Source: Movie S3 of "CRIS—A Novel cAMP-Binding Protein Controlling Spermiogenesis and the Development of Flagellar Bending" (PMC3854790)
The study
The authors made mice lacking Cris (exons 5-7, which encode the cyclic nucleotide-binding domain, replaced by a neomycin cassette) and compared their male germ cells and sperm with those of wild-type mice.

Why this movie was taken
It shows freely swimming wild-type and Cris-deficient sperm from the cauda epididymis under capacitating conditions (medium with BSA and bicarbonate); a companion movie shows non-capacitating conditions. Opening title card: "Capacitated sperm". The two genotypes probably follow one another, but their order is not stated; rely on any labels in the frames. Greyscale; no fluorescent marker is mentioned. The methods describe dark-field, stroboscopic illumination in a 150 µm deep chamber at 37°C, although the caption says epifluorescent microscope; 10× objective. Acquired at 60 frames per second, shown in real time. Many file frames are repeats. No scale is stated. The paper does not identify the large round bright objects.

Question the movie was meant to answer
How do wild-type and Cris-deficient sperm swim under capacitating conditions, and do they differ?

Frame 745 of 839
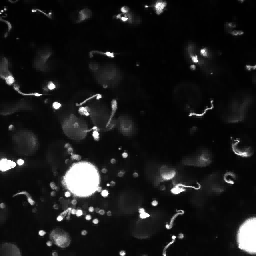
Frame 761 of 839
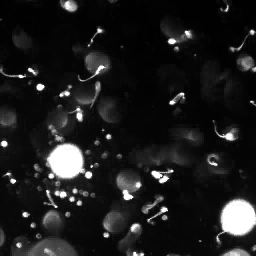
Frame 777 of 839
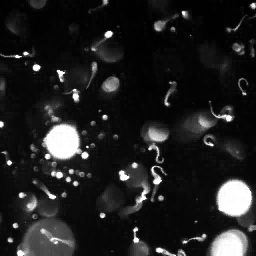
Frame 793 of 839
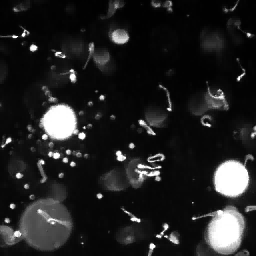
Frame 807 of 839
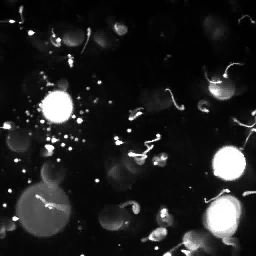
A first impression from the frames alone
One CRIS-deficient sperm changes swimming efficiency several times. Seen: it advances quickly with shallow alternating bends, slows to about a third as it crumples and folds into a hairpin, then reopens and keeps an intermediate pace. Inference: the axoneme can produce useful thrust, so a permanently broken motor is unlikely in this cell. Unstable control of bend amplitude would fit, and a population average could hide two alternating states. Tilt in depth could also shorten the tail and lower apparent speed.

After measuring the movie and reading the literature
One mutant sperm pauses, turns, then swims on
Once microscope stage movement is removed, one Cris-deficient mouse sperm stops advancing once, briefly, looks shorter and brighter while it turns, and then regains nearly its old speed; one normal sperm in the same movie also stalls and then moves on.

First, what cannot be tested: this 2D movie does not measure roll, depth, attachment or calcium, so the cause of the slowing is inferred. The evidence concerns one mutant cell and one event.

The entire field slides because the stage was moved by hand, as the Methods state. Balls and an immobile sperm slide together, and the sideways part of the slide falls near frame 760. In raw pixels the cell races, crawls through 761-785 and then moves at an intermediate pace. Relative to the balls it advances 29-30 px per 16 file frames, stalls once from about 745 to 759 (minimum 6.3 px), and regains 25-27 px before another dip to 18.6 px. The automatic body centroid gives a milder, 3.1-fold drop. So the stall is real, but the long slow phase and the intermediate pace are largely stage motion.

During the stall the projected body shortens, the head saturates, the tail looks folded and the cell turns by about 50 degrees. Speed tracks both length and brightness in this cell. Tipping or rolling in depth is the leading reading, at about 55%. Several measurements count against it. The head stops before the body shortens, and bright frames also occur during advance. In other cells brightness does not reliably mark slowing, and in one steadily swimming wild-type cell the sign is opposite. In Movie S2 a mutant cell curls into a sharp ring within focus and turns back. Real bending, the first reader's idea, therefore keeps about 35%.

The stall is not unique to mutants. One wild-type cell in the same movie moves, stalls while short and bright, and moves on. A screen initially suggested more stalls in mutants, but by eye only 1 of 10 mutant and 1 of 7 wild-type flagged S3 clips were clean stalls with resumption, and none of the 3 mutant or 2 wild-type S2 clips was. No difference between genotypes is claimed.

The paper gives population velocities and tethered waveforms, with no within-cell speed changes found. Its calcium-buffering data already argue against a broken motor. Free-swimming mouse sperm are known to roll with bright heads, turn abruptly after sparse rolls and reorient after transient attachment. What is left as new is one Cris-deficient example of similar appearance. That this cell can make useful thrust is supported; two alternating states are not.

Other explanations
1. Real strong bending (hairpin or coil) from asymmetric beat control, the reader's view: about 35%, raised. For: folded tail at 757-763; in S2 one mutant swims in, curls into a sharp in-focus ring at 531-537, opens and turns roughly 180 deg; the paper shows strong mutant asymmetry. Against: one short event, and a wild-type cell also stalls. Two lasting alternating states are not shown in 1 of 1 cell. It may combine with tilt.
2. Brief head attachment as sole cause: about 8%. For: head nearly fixed; transient attachment and release is known. Against: not measured, and the shape also changes.
3. Stage motion alone: about 1%; it explains the raw later low but not the corrected stall.
4. Identity swap: about 1%; none seen.

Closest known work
Nearest: PMC4354980 (opened). Same: free-swimming mouse sperm roll with a bright head and the wave turned into depth; infrequent spontaneous rolls abruptly change the path; attachment can be transient and release allows reorientation. Differs: not Cris mutants, 20 um chambers, high-speed imaging with head orientation resolved; its brightening usually recurs each beat. Left as new: only that one Cris-deficient cell shows a similar-looking stall and turn; rolling was not verified in it.
PMC6736438 (opened in part): single human sperm switch behaviour reversibly, about 90% at least once, 6.4 per min. Differs in species, 1 s scoring and minutes of recording.
PMC6023239 (abstract only): depth excursions and rolling of mouse sperm.
PMC3854790 (source): no within-cell speed changes found.

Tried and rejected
Phase correlation with an unsupported option failed; the replacement agreed with ball landmarks to a median 0.33 px per step.
The first automatic tracker missed the target and was discarded. The second found it, but inspection of its flags showed too many false stalls, so genotype rates are withdrawn. In wild type 345-407 the 'stall' was a different cell.
Head brightness as a general marker of stalling was tested in other cells and rejected.
One further wild-type clip (163-265) shows a short, bright, slow cell, but it leaves without resuming, so it is not counted. Speeds in um/s were not calculated.

